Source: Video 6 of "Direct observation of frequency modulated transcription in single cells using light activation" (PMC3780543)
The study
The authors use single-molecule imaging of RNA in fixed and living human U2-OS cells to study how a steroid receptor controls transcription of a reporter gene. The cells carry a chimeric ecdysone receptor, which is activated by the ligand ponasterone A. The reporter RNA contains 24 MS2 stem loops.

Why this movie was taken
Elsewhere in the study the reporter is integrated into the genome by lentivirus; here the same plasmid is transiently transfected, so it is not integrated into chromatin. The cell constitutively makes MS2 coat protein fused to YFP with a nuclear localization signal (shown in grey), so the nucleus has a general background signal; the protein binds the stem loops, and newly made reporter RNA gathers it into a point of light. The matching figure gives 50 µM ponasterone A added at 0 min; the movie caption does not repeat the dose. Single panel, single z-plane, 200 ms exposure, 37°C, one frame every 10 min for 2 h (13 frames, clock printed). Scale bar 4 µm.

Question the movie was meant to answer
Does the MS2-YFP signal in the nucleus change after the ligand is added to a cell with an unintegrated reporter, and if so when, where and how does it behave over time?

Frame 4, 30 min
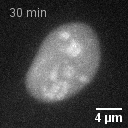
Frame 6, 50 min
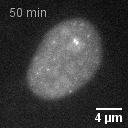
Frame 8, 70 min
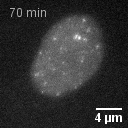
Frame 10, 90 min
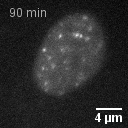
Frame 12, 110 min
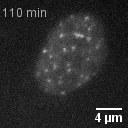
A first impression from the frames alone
Probable nucleoli go from enriched to depleted in coat protein as reporter foci appear. Seen: the bodies keep their contrast through 30 min, begin to fade at 40 min with the first focus, almost vanish by 60-70 min, and leave dark areas by 90-120 min. Proportional bleaching or defocus can lower contrast but should not reverse it. Known: NLS-tagged coat protein often collects in nucleoli, and mRNPs are largely excluded from them. Inference: reporter RNA drains a weakly held nucleolar pool and keeps the protein in particles that nucleoli exclude. The visible foci hold only a few per cent of the nuclear signal, so most of the titrating RNA would have to be dispersed in the nucleoplasm. Nucleolar contrast might then report total reporter RNA in the nucleus, including RNA too dispersed to see as spots. Alternatives are a ligand effect on nucleoli, or plasmid expression disturbing them.

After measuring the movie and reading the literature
RNA tag protein leaves probable nucleoli on induction
In one cell, switching on unintegrated reporter genes was followed by the RNA-marking fluorescent protein going from concentrated in bright nuclear bodies, probably nucleoli, to scarcer there than around them; a second responding cell showed the loss but not the clear reversal.

The reversal rests on one nucleus, and its cause is untested: there is no nucleolar marker, loop-less reporter, untreated transfected cell or RNA count in these movies.

In that nucleus (Video 6) coat protein starts out concentrated in bodies with the size and shape of nucleoli. As reporter foci appear, the bodies fade, match their surroundings and become darker. With the nucleus registered and foci masked, the body-to-nucleoplasm ratio is about 1.3 through 30 min, begins to fall at 40 min with the first focus, passes 1 between 70 and 80 min and reaches 0.76 at 120 min; all three measured outlines do so. The same outline placed at random is as dark in at most 1% of trials from 90 min on, but in 6% at 80 min. The nucleus dims 4.4-fold, probably partly by bleaching, but uniform dimming cannot reverse a ratio. Edge width changes somewhat, so a small focal shift is possible.

Video 7 supplies an unplanned comparison of one responder and one neighbour. The responder's ratio falls from 1.30 to 1.07 by 90 min and then stays near 1.1: loss, without reversal. The neighbour, with no visible foci, keeps 1.21-1.40 for 270 min and does not dim. The two overlap at 60 min (1.19 and 1.21) and separate only afterwards. Cytoplasmic RNA dots in the responder are clear by eye, but the median signal round its nucleus hardly rises. Its two daughter nuclei show bright bodies again (by eye), an observation confounded by mitosis and not confirmed by a texture measure. Integrated-reporter movies have no comparable bodies and cannot test the effect.

The simplest reading, about 70% likely, is titration: free coat protein enters nucleoli weakly, RNA-bound protein does not. Body contrast is nearly gone at 70 min, when detected foci hold 2.5% of nuclear signal, so dispersed RNA would have to bind most of the captured protein; that is inference. The main rival is a change in nucleoli themselves in strongly expressing cells.

The source paper prints the event in Figure 3 without remark, and keyword search of its text found nothing on nucleoli. Nucleolar enrichment of NLS-tagged coat protein is known in fission yeast. I found no open paper describing its loss on induction, but the search covered titles and abstracts and one lead was closed. This is a real and modest consequence of probably known behaviour.

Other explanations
1. Transcription- or plasmid-driven change in nucleoli or in their binding sites, in responders only: about 18%. For: would also be limited to responders; no marker. Against: dark areas keep the old positions, so the bodies do not simply dissolve; bright bodies seen again in 2 of 2 daughters (confounded by mitosis).
2. Loss of total coat protein (export, bleaching, turnover) with concentration-dependent partition: about 6%. For: the total falls 4.4-fold and Video 6 shows no matching rise outside the nucleus, so bleaching probably contributes to dimming. Against: linear partition gives no reversal; the dim non-responder is enriched at 73-121 grey levels (different movie, scales not strictly comparable).
3. Focus shift, rotation or masking artefact: about 4%. For: looser late registration, edge width changes. Against: shape-matched null at 90-120 min, sharp foci.
4. Ligand acting directly on nucleoli: about 2%. Against: 1 of 1 unresponsive neighbour in the same dish keeps its bodies; whether it took up ligand is not known.

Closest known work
Nearest: PMC13380965 (fission yeast MS2-MCP; opened by keyword). Same: MCP with an SV40 NLS is further enriched in the nucleolus with many promoter/5'UTR combinations. Differs: yeast, other construct; the passage found does not describe loss when RNA is induced. Left as new: the loss in 2 of 2 responding human nuclei and the reversal in 1.
PMC9207383 (influenza vRNA; opened): MCP-GFP with 24 loops; says GFP is largely excluded from nucleoli; Pol I RNA signal in probable nucleoli, no titration of a nucleolar pool.
PMC10936773 (C. elegans; opened by keyword): surplus unbound MCP is sequestered in nuclei; no nucleolar readout.
PMC3780543 (source): shows the event, does not describe it.
PMC9537521, PMC7062757 and PMC6913125 (opened by keyword): no nucleolar passage. PMC7157774: Gag, not coat protein, in nucleoli. PMC4764064, believed from memory to be an early MS2 paper (Fusco et al. 2003), is not in the open collection. Exclusion of mRNPs from nucleoli is established knowledge recalled, not tested here.

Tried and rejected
Uniform bleaching and defocus. Chance match of dark areas with bodies: rejected from 90 min, not at 80 min (6%). Rise of signal outside the nucleus in Video 6: none seen, though the crop is small. Integrated-reporter movies as controls: no bright bodies to start with, no test. Registration-free texture statistic on parent, daughters and control in Video 7: did not discriminate, so it supports nothing. Two other bright nuclei in Video 7 are display-saturated early and unmeasured. Frames 18 and 19 of Video 7 give identical values, apparently a repeated frame. Videos 4, 5 and 9 were not opened.

